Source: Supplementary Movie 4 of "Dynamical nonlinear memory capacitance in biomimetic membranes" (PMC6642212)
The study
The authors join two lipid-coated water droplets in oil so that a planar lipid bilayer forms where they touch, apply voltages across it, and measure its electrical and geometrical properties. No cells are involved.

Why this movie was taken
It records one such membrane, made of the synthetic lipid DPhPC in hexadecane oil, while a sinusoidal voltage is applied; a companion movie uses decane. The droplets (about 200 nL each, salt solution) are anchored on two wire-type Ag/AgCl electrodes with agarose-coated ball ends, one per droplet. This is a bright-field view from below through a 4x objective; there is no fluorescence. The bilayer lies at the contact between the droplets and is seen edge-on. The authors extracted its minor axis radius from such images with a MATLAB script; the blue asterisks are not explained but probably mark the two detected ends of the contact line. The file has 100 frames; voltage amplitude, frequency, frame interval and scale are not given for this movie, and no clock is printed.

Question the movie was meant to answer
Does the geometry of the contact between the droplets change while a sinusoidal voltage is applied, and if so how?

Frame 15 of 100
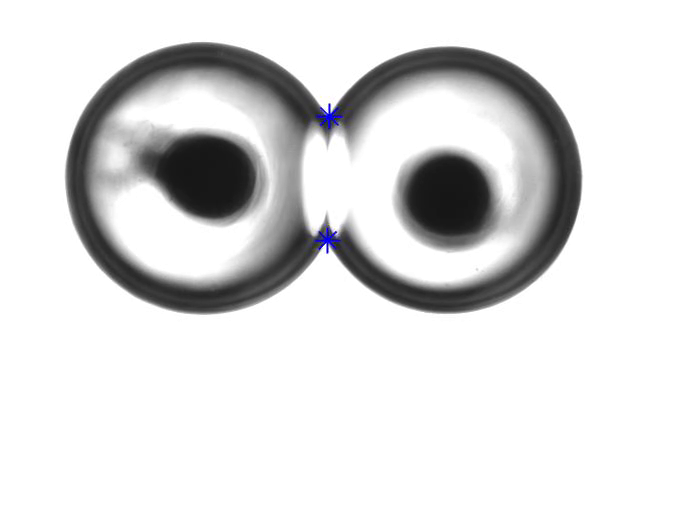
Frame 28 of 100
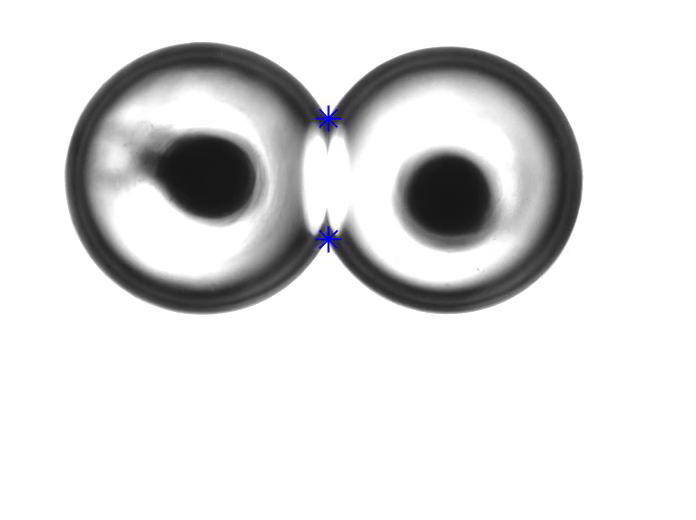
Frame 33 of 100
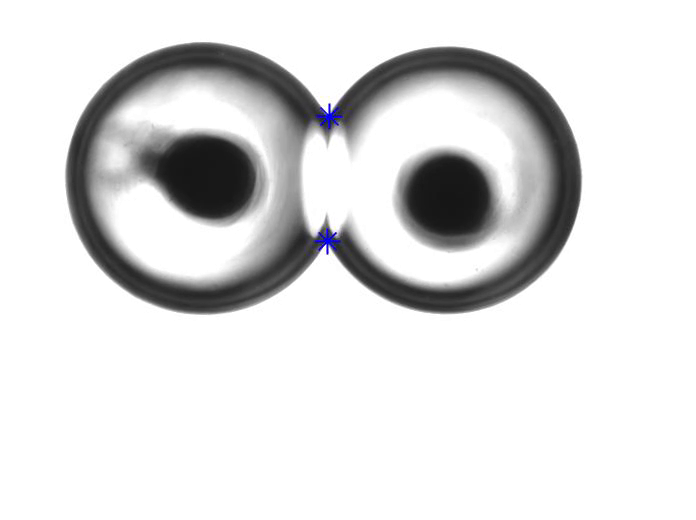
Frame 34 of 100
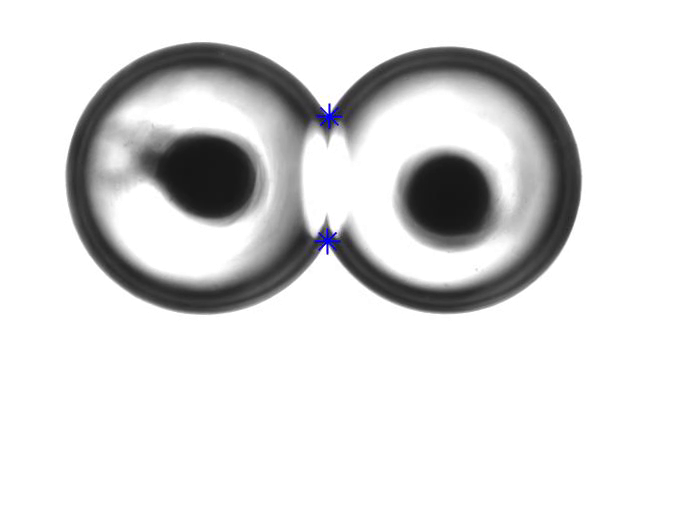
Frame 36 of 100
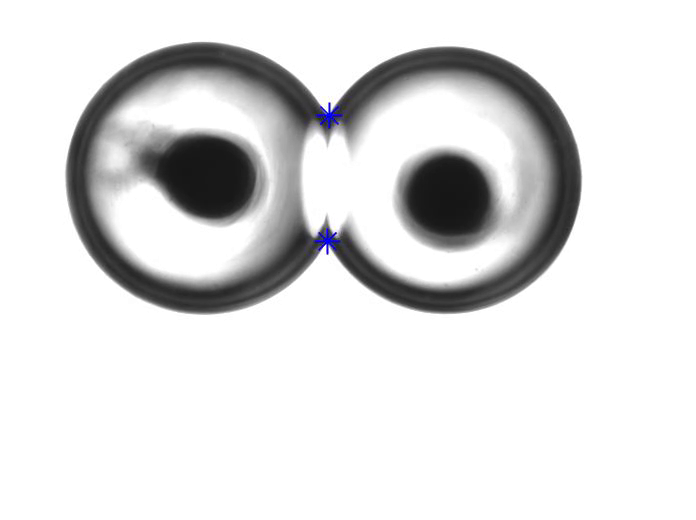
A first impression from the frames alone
The membrane repeatedly grows and shrinks by about 9-10% in area without fusing, which makes it a capacitor whose plate area follows the voltage. Seen: in every unbroken run (frames 14-23, 47-56, 64-73, 75-84, 86-95) the contact lengthens and/or shortens gradually by up to about 5%, while the cusps and far edges move with it and the electrodes stay still. Known: charging a droplet bilayer lowers its effective tension roughly with voltage squared (electrowetting). Inference: capacitance should rise and fall with area, even if thickness stays constant. If the area lags the voltage, charge at a given voltage will depend on recent history, so the bilayer would act as a volatile memory capacitor. An area that varies at twice the drive frequency should also add a third harmonic to the capacitive current.

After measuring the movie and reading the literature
Voltage makes membrane breathe; movie frames are shuffled
In one hexadecane membrane, the contact between two droplets rhythmically widens and narrows by about 5% in length (about 10% in area) during an applied alternating voltage, which is the source paper's own main result, while the sudden jumps in the movie arise because its frames were saved in alphabetical rather than time order.

Two lipid-coated droplets held on fixed electrodes share a bilayer that visibly breathes. The first reader's observation is correct for this one membrane. The distance between the marked contact ends ranges from 116 to 127 pixels, and an independent measure from circles fitted to the outer rims follows it with r=0.97. As the contact widens, the far edges move toward each other while droplet radii vary by under 0.2%. Electrodes oscillate by at most 0.07 pixel, against 0.33 and 0.54 for the far edges. Length changes by 4.8% peak to trough, so area by about 10% if the ellipse keeps its shape.

The movie nevertheless misleads. Its runs are separated by jumps because the frames follow alphabetical file names. Restoring numerical order to the first 100 names of 1 to 150 cuts the largest step from 6.8 to 1.5 pixels, better than any other numbering tried. All 6 detected troughs and 5 interior peaks then follow one rhythm. The narrowest outliers are simply the start of the record; 50 true frames are missing. The decane movie has the same fault and also oscillates. With the same measure, 2 of 2 measurable formation movies show a best sinusoid of 0.30% or less, against 2.44% here. Those are weak controls, because they show other membranes, still growing.

The best explanation is electrowetting: voltage of either sign lowers bilayer tension and enlarges the contact. The oscillation is seen; the cause is inferred from the paper. Memory cannot be tested in the film, which has no voltage trace or clock. If frame 1 is voltage onset, the troughs show almost no lag, which gives the memory claim no support from the images alone.

The source paper does provide the support, and it is the headline. It calls the membrane a volatile memcapacitor, reports frequency doubling and cites this movie for electrowetting. It plots pinched loops and radius over time, bracketing my amplitudes. Images and current recorded together attribute 99.5% of the capacitance change in hexadecane to area, and oil-free membranes lose the hysteresis. Later papers extend and model it. Only the phrase "third harmonic" was not found, and it follows from the paper's equations (inference).

Verdict: the observation is real and the interpretation right, but it is the paper's own main result. The shuffled order, apparently unreported, matters to anyone re-measuring the movies and is not a biological finding.

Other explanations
1) Tracking noise in asterisks: rejected; rim fits and far edges oscillate too. About 1%.
2) Stage drift, focus or electrode motion: rejected; far edges move oppositely, radii vary under 0.2%, electrodes at most 0.07 px. About 1%.
3) Real sudden collapses at file frames 35, 63, 74, 85: rejected; these frames fit smoothly in numerical order. Under 1%.
4) Electrocompression as the visible cause: bright field cannot see thickness, but the paper attributes 99.5% of the capacitance change in hexadecane to area and says thinning does not stretch these membranes. About 2% as main cause.
5) Area follows voltage with no memory: not excluded by this movie, whose conditional lag is near zero; contradicted by the paper's electrical loops at 0.005-2 Hz in hexadecane.

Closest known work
PMC6642212 (source, opened) is the nearest: same movie, mechanism, memory loops, frequency dependence; it lacks only the phrase third harmonic. PMC9897439 (opened, passages): DPhPC/hexadecane droplet bilayers with pinched q-V loops, short-term memory credited to area and thickness change; adds long-term potentiation. PMC9861822 (opened, passages): models lipid bilayer memcapacitance with capacitance quadratic in voltage and viscous lag; differs in using an equivalent circuit. PMC6283991 (search abstract only, not opened): bilayer tension from droplet shape. Nothing biological is left as new.

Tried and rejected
Asterisk noise (rim fits agree); drift or electrode motion (electrodes still); real abrupt collapses (text-sorted names); identifying the drive frequency (15.1 frames per area cycle fits about 2 s per frame at 0.017 Hz, 0.2 s at 0.17 Hz or 0.08 s at 0.417 Hz); deriving memory from the movie (no clock, conditional lag near zero); rim chord as contact length in decane (understates the change); neck measure in Movie 1 (returned zero).

